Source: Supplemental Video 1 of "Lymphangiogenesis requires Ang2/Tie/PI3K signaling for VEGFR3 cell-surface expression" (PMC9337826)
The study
The authors use gene deletion, blocking antibodies and gene transfer in mice, plus cultured lymphatic endothelial cells (LECs), to ask how the growth factor Ang2 and the receptors Tie1 and Tie2 relate to VEGFR3, the receptor for the lymphatic growth factor VEGF-C.

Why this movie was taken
It follows the two receptors in living cells, alongside experiments on fixed cells. The cells are cultured microvascular LECs in 100 ng/ml VEGF-C. Receptors at the cell surface were labelled with non-activating fluorescent antibodies: VEGFR3 is red, Tie1 is green; red and green overlap looks yellow or orange. Blue is VE-cadherin, an endothelial cell-cell junction protein; it was captured only every 10th frame, so the blue outline may not match the other colours in time. Single panel, time-lapse microscopy, one frame per minute, printed clock from 0 to 48 min. Scale bar 20 µm. No untreated control is shown in this movie.

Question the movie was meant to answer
Where are the labelled VEGFR3 and Tie1 over time in the presence of VEGF-C, and how do their distributions compare with each other?

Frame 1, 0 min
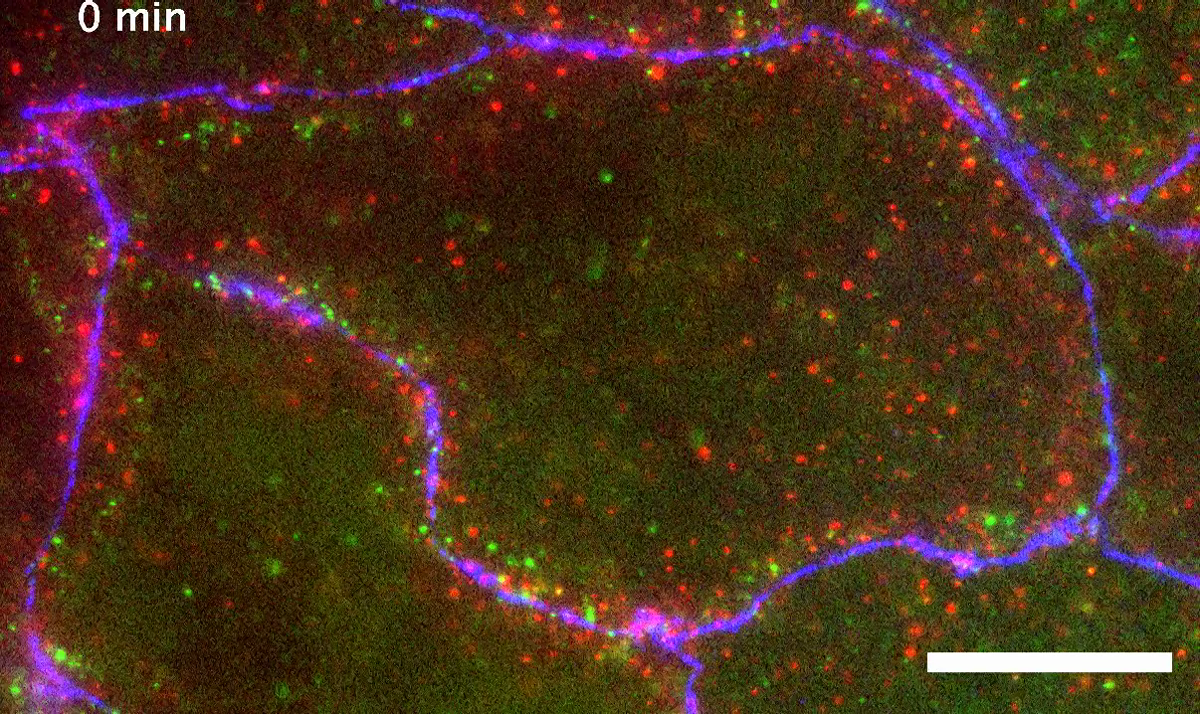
These lymphatic endothelial cells form a confluent sheet, the cultured counterpart of a lymphatic vessel lining, held together by VE-cadherin, which draws a nearly continuous outline around one large central cell and parts of its neighbours. VEGFR3 is the tyrosine kinase receptor for VEGF-C; in endothelial cells generally, ligand binding drives receptor dimerisation, phosphorylation and endocytosis, after which receptors are recycled or degraded. Tie1 has no well-established high-affinity ligand of its own and works largely with Tie2, the angiopoietin receptor. The experiment asks whether surface-labelled VEGFR3 and Tie1 travel together or apart under VEGF-C. Because the antibodies tag receptors at the surface, newly made receptors may go unseen.

At clock 0 the two pools already differ. VEGFR3 lies along junctions, where it overlaps VE-cadherin, and also in many discrete puncta across the cell bodies. Tie1 forms fewer, mostly smaller puncta, concentrated beside some junction stretches, notably the central cell's lower-left border, with small clusters just inside its upper-left edge. Most puncta carry one receptor; a few near junctions appear to carry both. The VEGFR3 puncta are probably endocytic vesicles, suggesting uptake has begun, but surface clusters would look similar, and the time since VEGF-C addition is not stated.

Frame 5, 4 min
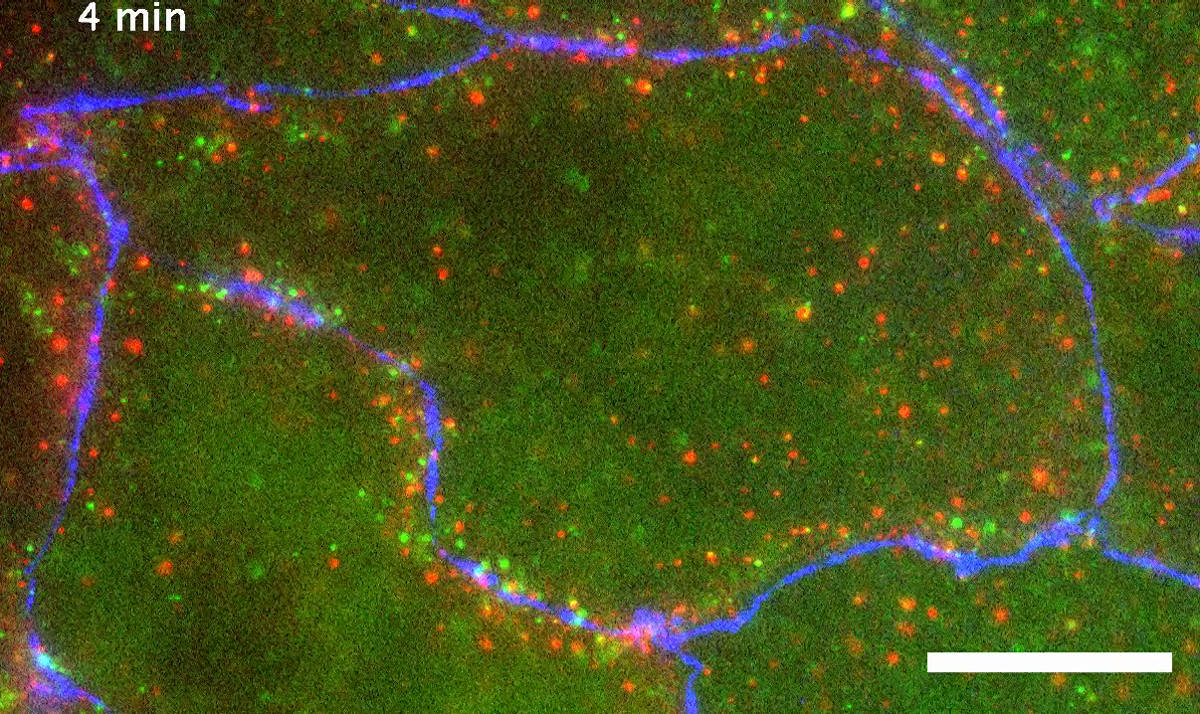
VEGFR3 is leaving the junctions and gathering into vesicle-like puncta, while Tie1 mostly stays put. At clock 0 the receptor overlapped VE-cadherin along much of the outline. By 4 min its excess there over the nearby cell body has fallen by about a third, most clearly on the lower-left neighbour's outer border, with remnants at a few thicker stretches and corners. The fall is spread over the first three minutes, while diffuse VEGFR3 signal over the cell bodies stays level, so general dimming is an unlikely cause. The VE-cadherin image is held, however, so junctions creeping away from the old outline would exaggerate the loss.

VEGFR3 puncta become slightly larger and brighter, thin out a little near the junctions and become more numerous deeper in the cells; some collect just inside the neighbour along the central cell's lower-left border. They shift position from minute to minute, which favours mobile endosomes, perhaps fusing, over fixed surface clusters. This fits VEGF-C-driven endocytosis, though antibody-tagged receptor could also be taken up constitutively.

Tie1 puncta remain clustered beside the same junction stretches, often next to VEGFR3 puncta but mostly separate. A minority, roughly one in six compared with one in eleven at clock 0, already coincide with VEGFR3, well above the few per cent expected by chance.

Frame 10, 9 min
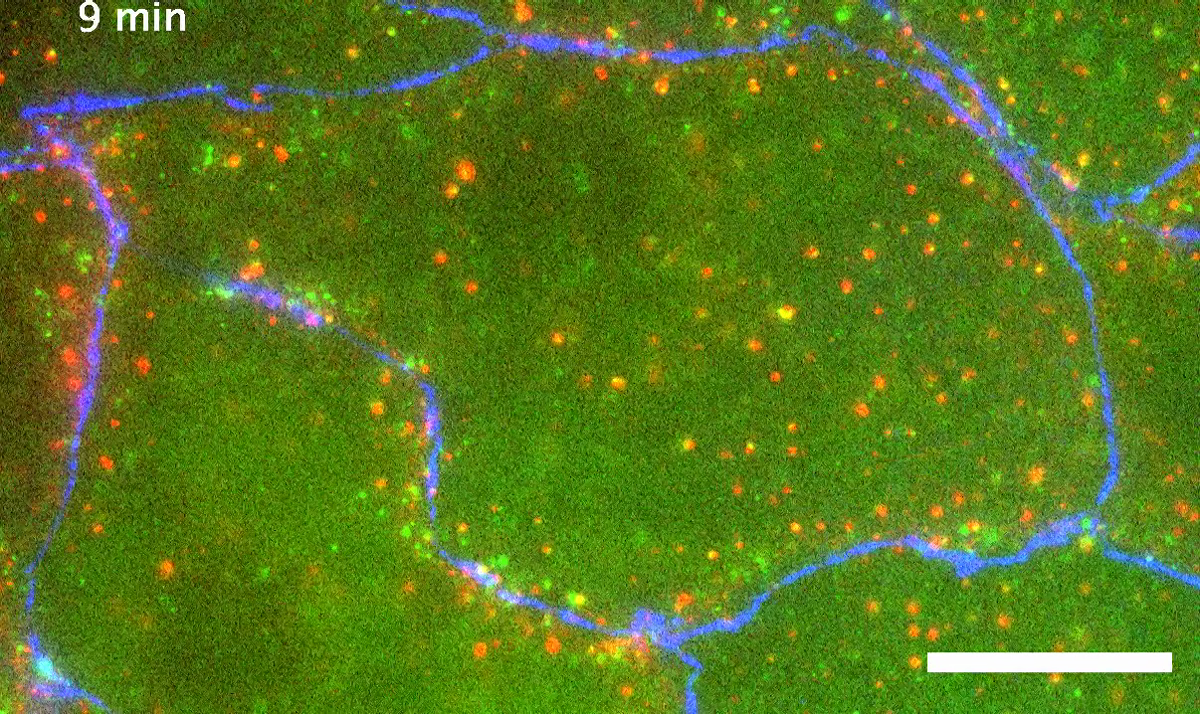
VEGFR3 is moving deeper into the endosomal system, and Tie1 is beginning to share its compartments. The crowd of small VEGFR3 puncta just inside the neighbour, along the central cell's lower-left border, has thinned to fewer, larger ones. Early endosomes in other cells consolidate this way by fusing, though no fusion is resolved here and vesicles may simply have left the focal plane. In the central cell's upper part, a bright VEGFR3 punctum near the junction disappears as a faint blur emerges about 3 µm inward at 6 min, sharpening into a large body by 8 to 9 min. This is probably one vesicle travelling inward and through focus. VEGFR3 at the upper junction also fades further.

Roughly a quarter of the brightest Tie1 puncta now coincide with VEGFR3, up from about one in eleven at clock 0 and far above chance. They include several in the central cell's interior, where VEGFR3 bodies contain or adjoin a compact Tie1 spot. The diffuse Tie1-channel signal also rises, but the overlap persists when each spot is judged against its immediate surroundings, so a brighter background does not explain it. Co-uptake, or delivery of separately internalised receptors to the same endosomes, would both produce this. Most Tie1 still clusters beside the junctions.

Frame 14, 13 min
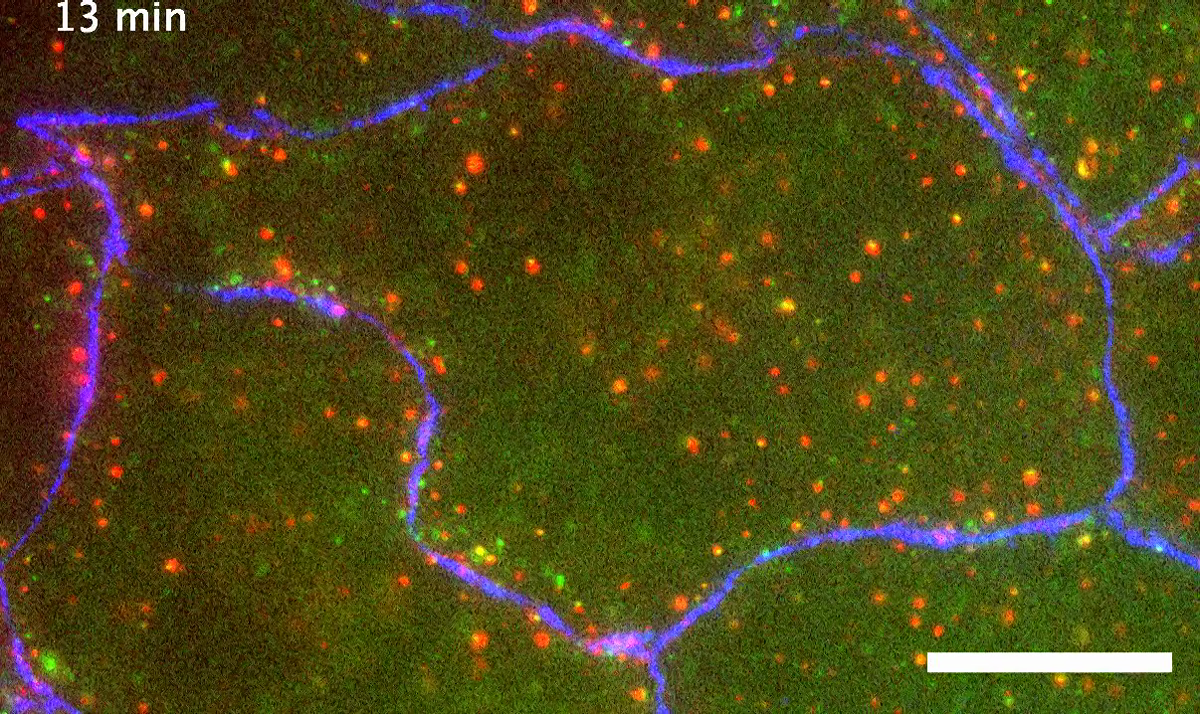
The sheet stays joined while its junctions shift. The VE-cadherin image, renewed at 10 min, shows borders displaced by roughly 1 to 3 µm in different directions: the lower part of the lower-left neighbour's outer border has moved outward and a dip in the central cell's lower-right border has straightened. Unequal shifts argue against simple stage drift and fit ordinary actin-driven junction remodelling, though without a control they cannot be credited to VEGF-C.

VEGFR3 remains mostly in discrete, probably endosomal puncta. The renewed outline also reveals VEGFR3 still at thick junction stretches and the lower corner. At 10 min its junctional excess was about a third below the starting level, so the loss is real, although the outdated outline had made it look larger.

Tie1 keeps entering VEGFR3-positive compartments. About a third of the brightest Tie1 puncta now coincide with VEGFR3. This holds at 13 min, when the diffuse Tie1-channel signal drops abruptly, which shows that the overlap does not depend on background. VEGFR3 puncta of similar brightness also carry nearly twice the Tie1 signal they did in the first minutes, which a constant bleed-through of VEGFR3 signal would not give. Tie1 also remains in separate clusters beside the central cell's lower-left border.

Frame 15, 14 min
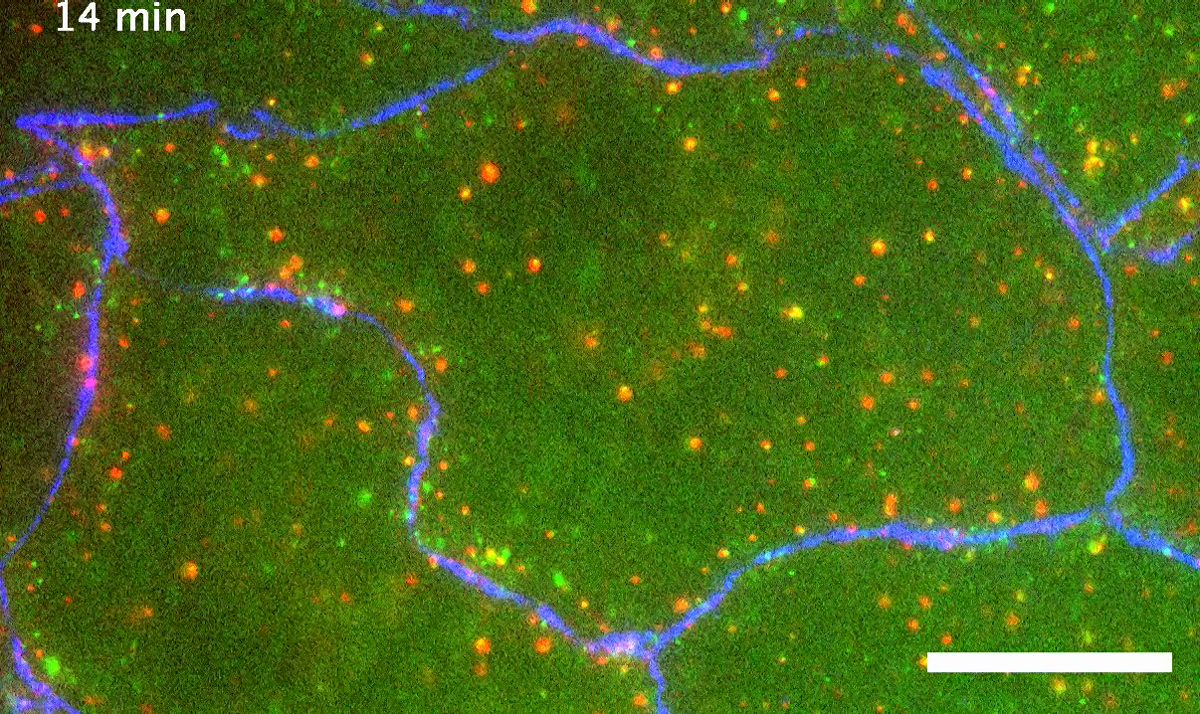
VEGFR3-bearing puncta keep moving through the cells, many now carrying Tie1 with them. Over this minute the large VEGFR3 body in the central cell's upper part and one in the lower-left neighbour each shift by about 1.5 µm, while more than half of the puncta move less than 0.5 µm once a common shift of about 0.5 µm is allowed for. This mixture suggests intermittent transport, probably by motors on the cytoskeleton. Near the central cell's upper-left border, a VEGFR3 punctum that touched a Tie1-rich spot seems to have separated from it by 2 to 3 µm, if it is the same one. Some contacts are therefore passing encounters rather than shared compartments.

Elsewhere the two receptors coincide in interior puncta, including several mid-cell. More of them register as double-positive than a minute ago, but Tie1 spots also stand out more sharply in this frame, so this one-minute gain is probably better detection rather than a burst of uptake. Tie1 clusters remain beside the central cell's lower-left border. VEGFR3 puncta now touch the neighbour's outer junction, but the VE-cadherin image is held, so this is not evidence of receptor returning there.

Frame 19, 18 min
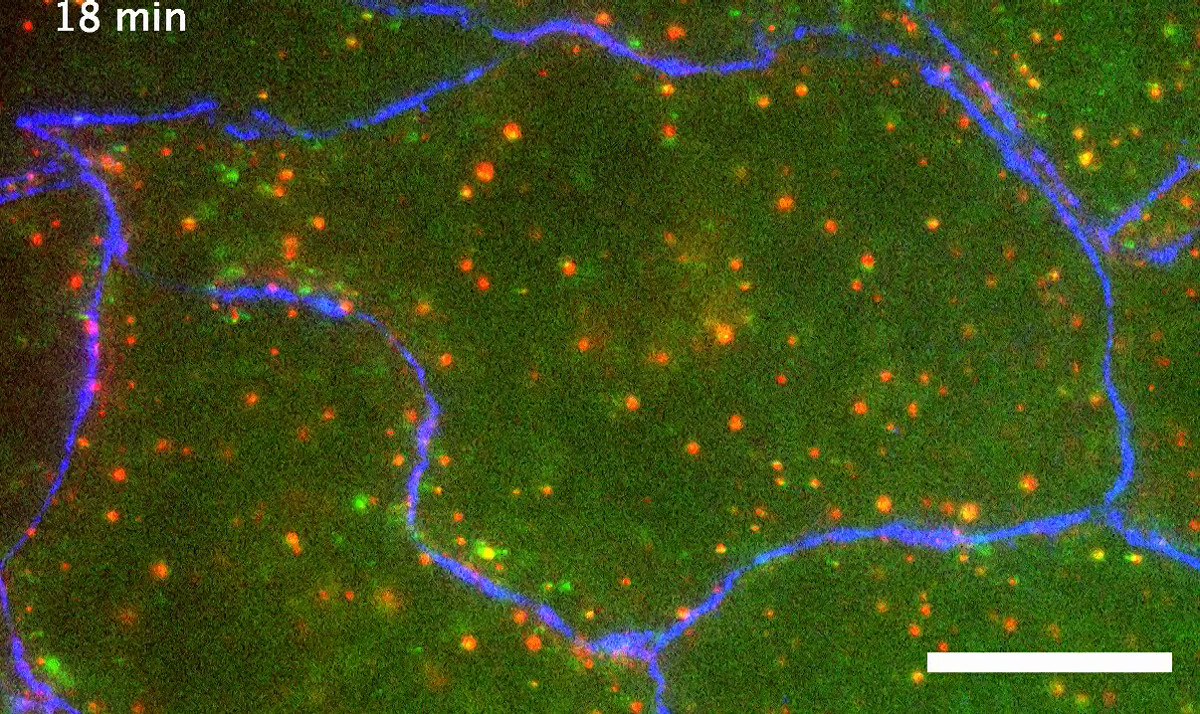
The cells keep shuttling VEGFR3-bearing vesicles in short runs and pauses, and a growing share of them carry Tie1. In the central cell's left arm, two puncta seem to jump about 2 and 3.5 µm toward the cell body between 15 and 16 min and then nearly stop, while a large one in the lower-left neighbour drifts about 2 µm the opposite way. Opposed directions rule out stage drift and support the motor-driven transport suggested earlier. A second large VEGFR3 body sharpens in the central cell's upper part, probably a vesicle rising into focus. Mid-cell, VEGFR3 signal is building up: a punctum brightens within a spreading hazy patch from 16 min, perhaps an endosome cluster collecting near the nucleus, though no nuclear marker or fusion is seen.

Close to half of the brightest Tie1 puncta now coincide with VEGFR3, even as diffuse Tie1-channel signal dims. The separate Tie1 pool shrinks at the same time: small puncta along the upper-left border become sparser, and the lower-left border holds only about half the punctate Tie1 it had at clock 0, although its larger clusters persist. Uptake into VEGFR3 compartments could account for this, but so could shedding of the Tie1 ectodomain, which VEGF triggers within minutes in other endothelial cells (PMC3250418) and which would remove an antibody-tagged receptor. The held VE-cadherin image cannot show whether junctional VEGFR3 has changed.

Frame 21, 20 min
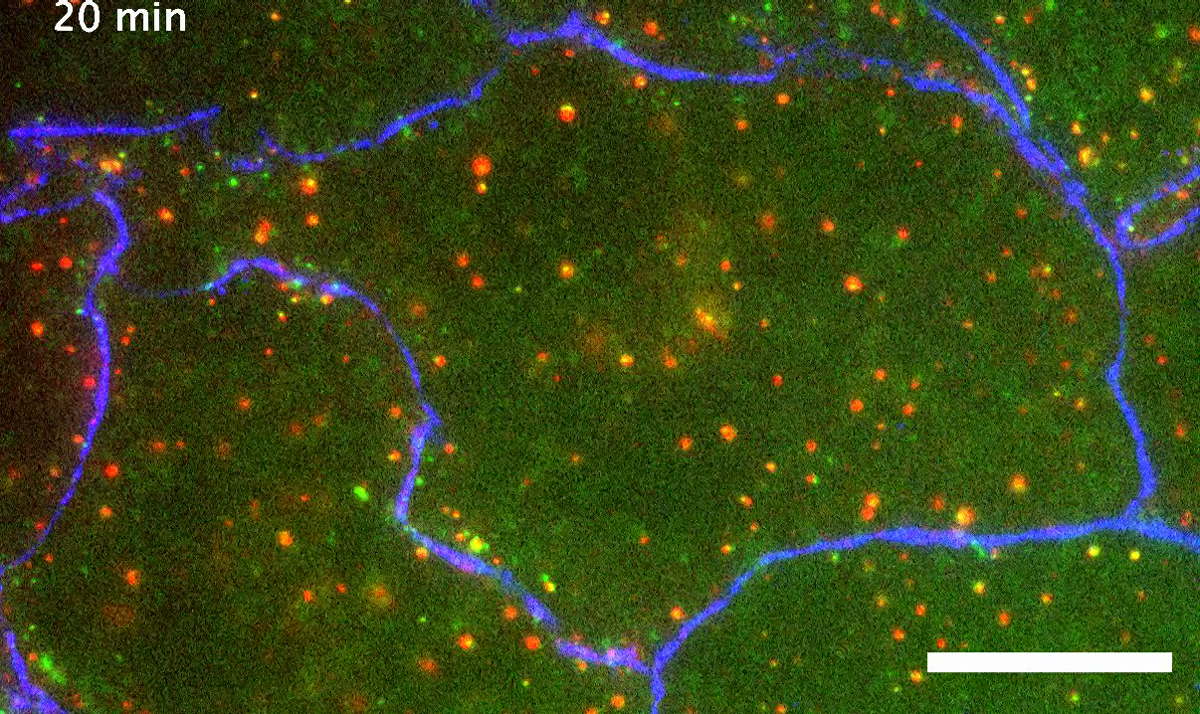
Both receptors are still partly at the junctions, as the renewed VE-cadherin image shows, but junctional VEGFR3 is now clearly weaker than at the previous update at 10 min. Over ten minutes the borders shifted unevenly by about 1 to 2.5 µm, consistent with the remodelling already described. The central cell's upper-left border now bows over the strip where VEGFR3 and Tie1 seemed to lie just inside the cell at 18 to 19 min, so part of that receptor was junctional. The lower-left neighbour's outer border has also moved onto a faint VEGFR3 line that ran beside it. The lower-left Tie1 clusters still touch or flank the junction. At the neighbour's upper corner VE-cadherin has broken into fragments, probably a rearranging or overlapping contact; no open gap is evident.

VEGFR3 vesicles keep moving intermittently: one large body in the upper central cell seems to jump nearly 5 µm by 19 min, then stops, again suggesting motor transport. The mid-cell group now holds Tie1 as well as VEGFR3. Its main bright patch contains a compact Tie1 signal, as expected if receptors taken up separately or together converge on the same endosomes. Across the sheet close to half of the bright Tie1 puncta coincide with VEGFR3.

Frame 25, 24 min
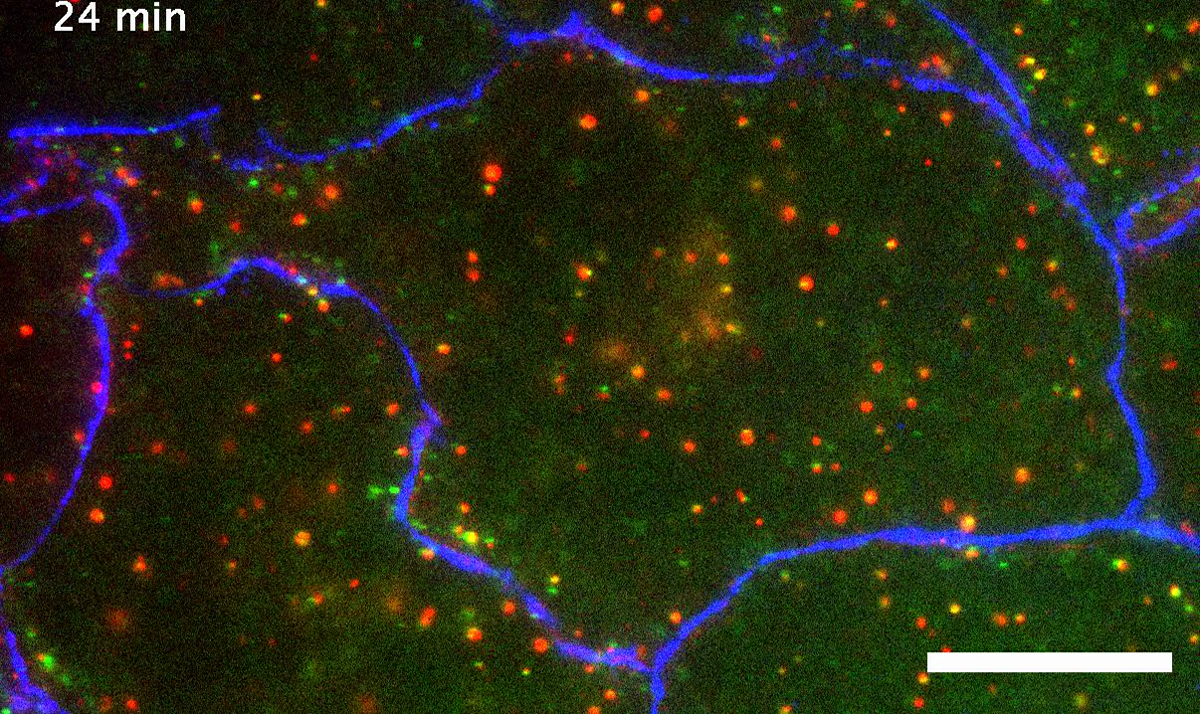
Endosomes carrying VEGFR3 seem to meet and part again rather than simply consolidating. In the central cell's left arm, a VEGFR3 cluster moves about 3 µm outward by 22 min, looking larger as a nearby punctum disappears, apparently joining it. At 23 min it breaks into several parts. By 24 min one punctum has moved on, and an elongated patch lies almost 5 µm away, beside the thin junction. Fission of one endosome or separation of crowded vesicles would look alike at one frame per minute. The bright mid-cell VEGFR3 spot loosens into haze with scattered puncta, yet the VEGFR3 signal of that region as a whole does not fall, so the group is being rearranged rather than lost.

About half of the brightest Tie1 puncta now coincide with VEGFR3, although diffuse Tie1-channel signal has dimmed again. The shared puncta are richest in Tie1 in the upper-right and lower-right cells, whereas those in the left-hand cell remain nearly VEGFR3-only, so the degree of sharing differs between neighbours. A separate Tie1 pool persists near the lower-left border. Its compact patch just inside the neighbour resolves into at least two spots by 23 to 24 min without visible VEGFR3, so this pool stays local but reorganises.

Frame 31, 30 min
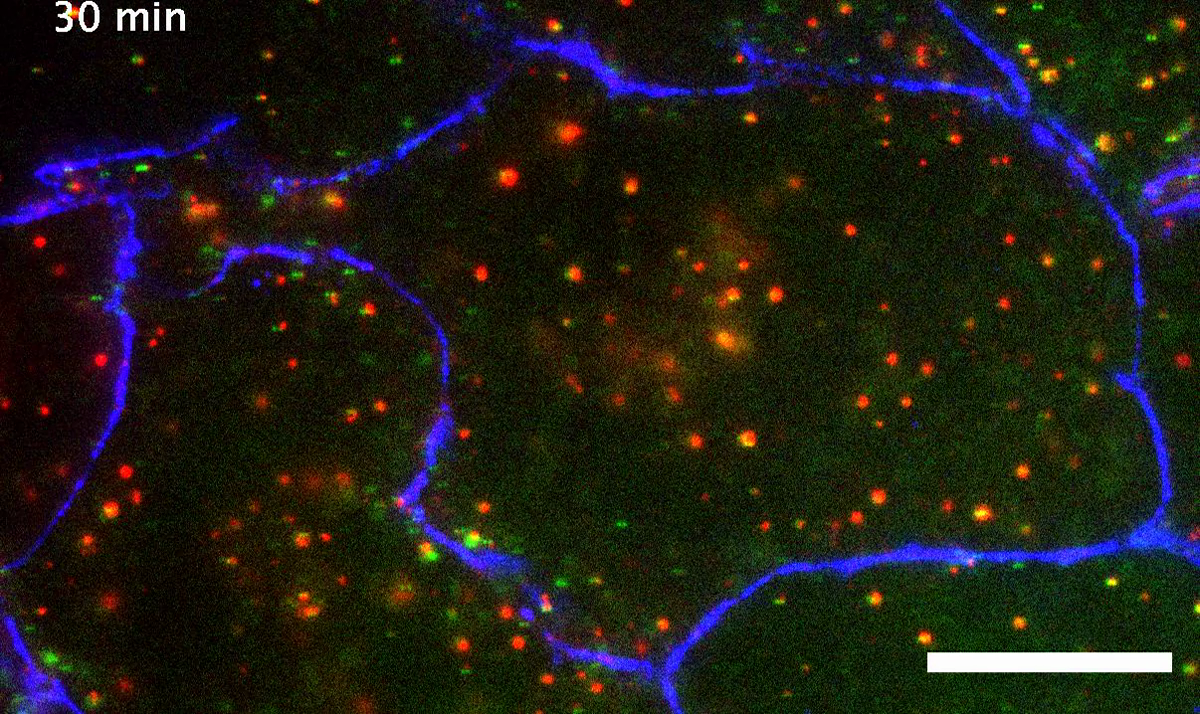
The cells loosen part of the lower-left border while still regrouping receptor in vesicles. VE-cadherin, continuous there at 20 min, is interrupted in the image renewed at 30 min: a thick stretch tapers into faint mesh and an isolated fragment before the junction resumes several micrometres on. This fits a contact being dismantled or re-formed; membrane overlap cannot be judged, so it is not evidence of a hole in the sheet.

A faint VEGFR3 line had separated from the held outline along the lower-left neighbour's outer border by 28 to 29 min. The renewed VE-cadherin now lies about 2 µm inward, near that line. The VEGFR3 punctum that looked junctional on this border now sits clear of it, in the cell beyond, so that overlap came from the outdated outline.

In the central cell's left arm, two VEGFR3 puncta close up into a larger body by 28 min and another irregular cluster forms by 29 min, either fusion or crowding. The mid-cell region gains VEGFR3 over this interval, and its brightest body clearly carries Tie1 too, perhaps endosomes collecting near the nucleus.

Tie1's compact patch inside the neighbour disperses, but Tie1 along the lower-left border strengthens again, partly in spots that coincide with VEGFR3. Across the sheet about half of the bright Tie1 puncta remain double-positive, while diffuse signal is near its lowest.

